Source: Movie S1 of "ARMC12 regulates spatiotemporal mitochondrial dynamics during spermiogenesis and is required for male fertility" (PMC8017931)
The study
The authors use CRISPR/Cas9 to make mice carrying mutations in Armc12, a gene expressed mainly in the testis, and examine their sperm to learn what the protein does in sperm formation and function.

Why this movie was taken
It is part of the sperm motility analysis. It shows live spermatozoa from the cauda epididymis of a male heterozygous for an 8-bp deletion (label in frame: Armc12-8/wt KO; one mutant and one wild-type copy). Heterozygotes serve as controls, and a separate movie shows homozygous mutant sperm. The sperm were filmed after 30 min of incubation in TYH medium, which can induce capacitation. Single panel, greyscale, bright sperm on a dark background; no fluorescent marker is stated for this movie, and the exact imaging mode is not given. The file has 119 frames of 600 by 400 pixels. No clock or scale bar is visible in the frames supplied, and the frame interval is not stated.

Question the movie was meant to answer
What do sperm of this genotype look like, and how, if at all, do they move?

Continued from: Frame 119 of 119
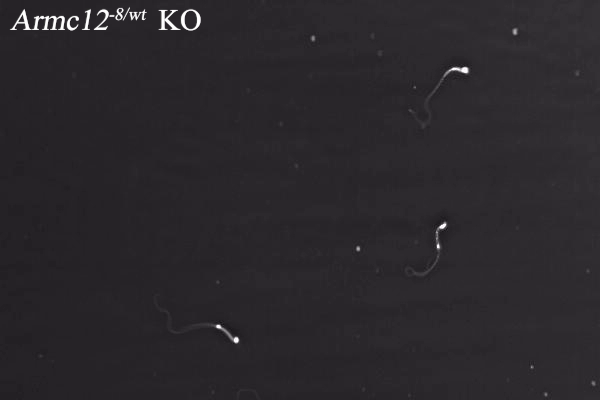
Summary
Dynein motors slide the axoneme's microtubules using ATP. Elastic structures turn sliding into bends that start in the midpiece, travel down the principal piece and push on the fluid. All three sperm did this from frame 1 to 119, each on its own rhythm. The third first hooked twice on one side with only a straight pause between (about frames 13 and 31), then alternated a deep hook with a shallow opposite arch about every 19 frames.

The middle sperm cycled every 18–21 frames until about 54, then held or re-tightened a bend on one side. It unloaded this between 97 and 103, propagated another by 117 and probably reversed by 119. The upper sperm cycled about every 30 frames, with its midpiece reversing near 10, 27, 37, 57 and 70. It then stayed bent to one side until about 105, skipping a reversal, before bending the other way again by 115. Every sixth frame repeats the one before it, so each count includes about one-sixth repeats.

The third sperm's head advanced more than half its visible length and the upper's roughly a third. The middle sperm's droplet ended almost where it began while the cell turned around: its tail trailed one way at frame 1 and nearly the opposite way at 119.

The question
The movie answers this partly. It shows clearly that these heterozygous sperm have attached heads, continuous flexible midpieces and complete tails, and that they beat actively. Bend formation, reversal and propagation are plain in frames 6–24, with repeats throughout. Frames 1, 29, 54, 89 and 119 show head-first progress in the third sperm, mostly after about frame 24, a smaller gain in the upper, and turning in the middle. The steadiest nearby particles stay put, so flow does not explain this.

The third sperm gained just over half a midpiece per steady beat, with its head travelling about 2.7 times its net advance. Large swings around a small net gain are normal: free-swimming mouse sperm elsewhere covered about four times their net distance (PMC4354980).

The companion movie of homozygous sperm, with the same pattern of repeated frames, shows the contrast. Their midpieces look thick, clumped and nearly unbending, the tails beat weakly behind them, and the two heads travel about a fifth as far as these. One working Armc12 copy is therefore compatible with motility, and losing both goes with a stiff-looking, poorly bending midpiece. Three cells without a time or length scale cannot give speed, motile fraction or capacitation state, and neither movie shows what ARMC12 does.

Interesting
1. The middle sperm's prolonged one-sided bending (about frames 54–103) coincided with its turnaround, and the upper sperm's (about 70–105) with its head swinging aside. A delayed dynein switch may steer a sperm. I am confident of the reorientation, but not its cause. Rolling is a serious alternative: the middle cell's midpiece looks foreshortened near frames 91–99, and infrequent rolling abruptly turns mouse sperm elsewhere (PMC4354980). Calcium imaging with three-dimensional tracking would separate these.

2. The third sperm alternated deep hooks with shallow arches yet kept a fairly straight course. Other mouse sperm do this by rolling with each beat, and those that do not roll swim in circles (PMC4354980). Here the deep hook stayed on the same side, which argues against a full roll every beat, so bends farther down the tail or the glass may balance it. The asymmetry is fairly certain, the balance a guess. Curvature tracing with head-roll measurement, with and without calcium chelation, would help.

3. Two sperm carry a bright spot that moves with the tail near the expected midpiece end, probably a cytoplasmic droplet; the upper, slower-cycling sperm shows no obvious one. Both sperm in the movie of another heterozygous line carry a similar spot, so it is probably ordinary in these preparations. A link to beat rate is very uncertain with three cells. Droplet staining and timed beating across many wild-type and heterozygous sperm would show whether droplets matter or reflect maturation.

